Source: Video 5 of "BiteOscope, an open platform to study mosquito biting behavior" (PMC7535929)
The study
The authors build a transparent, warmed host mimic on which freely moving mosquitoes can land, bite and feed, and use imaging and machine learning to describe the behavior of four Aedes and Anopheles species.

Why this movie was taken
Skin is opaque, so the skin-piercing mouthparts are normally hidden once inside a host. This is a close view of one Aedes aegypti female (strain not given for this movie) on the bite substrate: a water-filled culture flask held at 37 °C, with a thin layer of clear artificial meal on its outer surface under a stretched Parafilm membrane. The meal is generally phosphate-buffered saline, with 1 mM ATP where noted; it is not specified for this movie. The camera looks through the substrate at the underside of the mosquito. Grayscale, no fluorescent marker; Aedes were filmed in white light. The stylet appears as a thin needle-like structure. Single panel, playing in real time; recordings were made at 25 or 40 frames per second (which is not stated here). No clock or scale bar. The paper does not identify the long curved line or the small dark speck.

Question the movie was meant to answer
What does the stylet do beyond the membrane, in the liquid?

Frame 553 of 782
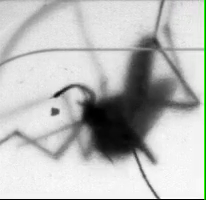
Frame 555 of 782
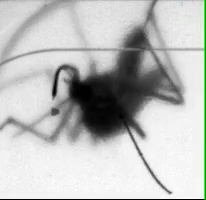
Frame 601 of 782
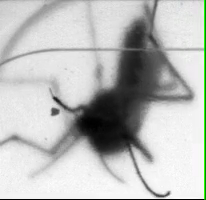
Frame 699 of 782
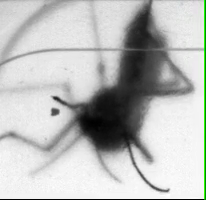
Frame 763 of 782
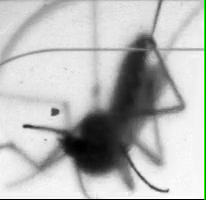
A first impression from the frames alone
The stylet sweeps repeatedly through about a right angle in open liquid, turning with the labium's end as a lever at the membrane hole. Seen: the labial tip stays fixed while the end of the labium tilts and the stylet swings across, flicks back and crosses again (613, 617, 619), then swings back by about 641. Known: in skin, mouthparts bend and search for vessels. Inference: neither tissue nor vessel is needed to trigger the sweep, and much of the aiming may come from head and labium pivoting about the hole, not from the stylet alone.

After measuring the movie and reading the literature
Mosquito needle and snout swing together once
In one bout by one yellow fever mosquito, the feeding needle swung through about a right angle in clear liquid in step with the tilt of its snout and front body above a fixed puncture point, but the needle also bent by itself, and which part drove the swing was not tested.

What was not shown comes first. Cause would need restraint of the head, membranes of other stiffness or faster imaging, none available. The lag test was run and is undecided. The stated refuting condition, stylet sweeps with head and labium still, was met in another species in Video 1. No other opened movie, 0 of 3, repeats the coupled sweep.

Mosquitoes pass a bundle of needle-like mouthparts through the skin while the sheath, the labium, bows and stays outside. The swing reported by the first reader is real, in 1 bout of 1 animal. Each image is stored about three times, leaving 24 images in frames 591-661. From 601 to 627 the stylet base turned about 98 degrees and the labium end about 70, around a labial tip that stayed within about 1 pixel in x and 3 in y. It crossed at 613, flicked back at 615, crossed again at 619 and was back near its 615 angle by 643.

The parts move together: r = 0.95, slope 1.46, changes correlated 0.85 at zero lag, and 13 of 13 labium steps above 5 degrees matched in sign. The front edge of the head blob follows the labium at r = -0.98, but the thorax edge moves too, so head alone is not established.

Several measurements go against a simple lever. Before 613 alone (n=7) the slope is not distinguishable from zero. The slope over all images exceeds one, which projection or fascicle bending could cause. From 627 to 631 the outer stylet turned 20 degrees with the labium unchanged, and at 621-625 the stylet moved 7 degrees against a 1 degree labium step. The brief re-extension at 687 is off the trend. In Video 1 the stylet switched between straight and hooked within three file frames while labial tip and head were nearly still (shape read by eye).

I therefore favour, for this bout only, a coarse swing with the front body and labium about the hole (about 60%) plus bending by the fascicle. Whether it is aiming or a by-product of leg pulling is untested.

The source reports stylet bending, extension and retraction, not this coupling (Figures 1 and 4; reporting form). Choumet et al. 2012 described wide probing from one entry point, including in skin without vessels. What is left as new, after open-access searches, is the measured zero-lag coupling in one bout.

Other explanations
1) Stylet muscle or fascicle flexion alone drives the swing and the labium follows. For: slope above 1; stylet-only bends at 627-631 and in Video 1. Against: the front edge of the head blob moves about 15 px and tracks the labium at r=-0.98, so the body certainly moves too. Untested for cause; about 10%.
2) Active stylet bending timed with front-body movement. For: slope about 1.5. Zero lag cannot separate it from a lever. About 35% as a substantial contributor; not exclusive.
3) Projection: a small 3D tilt of a steep stylet gives a large azimuth change and could inflate the slope. Against strong foreshortening: projected stylet length was 11.5-15.5 px at 609-639. Depth not measured. About 30% as source of the excess slope.
4) Incidental shaking from the leg pulls described for probing rather than aiming. Forelegs shift during 613-635 but were not tracked. About 35%; compatible with the lever geometry.
5) Drift, membrane drag or compression. Against: static speck and nearly fixed labial tip. Under 5%.

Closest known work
Nearest opened: PMC3521732, Choumet et al. 2012, Anopheles gambiae in mouse skin. Same: very flexible fascicle tip; a large area probed without changing the point of entry; probing for seconds in areas completely devoid of vessels; attributes flexibility to labral muscles; cites similar observations in Aedes aegypti on frog skin (original not opened). Differs: living tissue, and no labium or head angle measured in the passages read. Left as new: only the measured coupling of labium, front body and stylet in one bout.
PMC7535929 (opened, source): same movie; reports stylet bending, extension and retraction only.
PMC4625056 (opened): labium bends, labella stay on the skin, labrum bends toward vessels. No lever.
PMC4549640 (opened): stylet olfactory receptors; no kinematics in the passages read.
PMC5730186 (abstract only): labella stay on outer skin while stylets penetrate.

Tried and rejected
A check: stylet-length output unusable. A check: search arc too narrow, no stylet traced. A check: pooled fit (slope 1.88, r 0.74; before 612 slope -1.54, r -0.52) rejected because the trace visibly followed a leg shadow at 597-607. A check: body phase correlation rejected, as static features can lock it. First bite site, frames 289-399: labium foreshortened, not quantified. Later brief re-extensions at 685-691: 685 and 691 agree in direction with the coupling, but 687 reads stylet 184-198 deg with labium -18 to -27 deg, off the trend; stylet only about 6-7 px long, so not used. Video 1 automatic stylet directions are contaminated by antennae; the hooked or straight reading is by eye. There the labial tip stayed within 1 px in x and 1.7 px in y and the head edge within 4 px over 277-322, but the fitted labium angle varied by 15 deg, so the labium was nearly, not perfectly, still. Videos 2 and 9: no resolvable sweep.

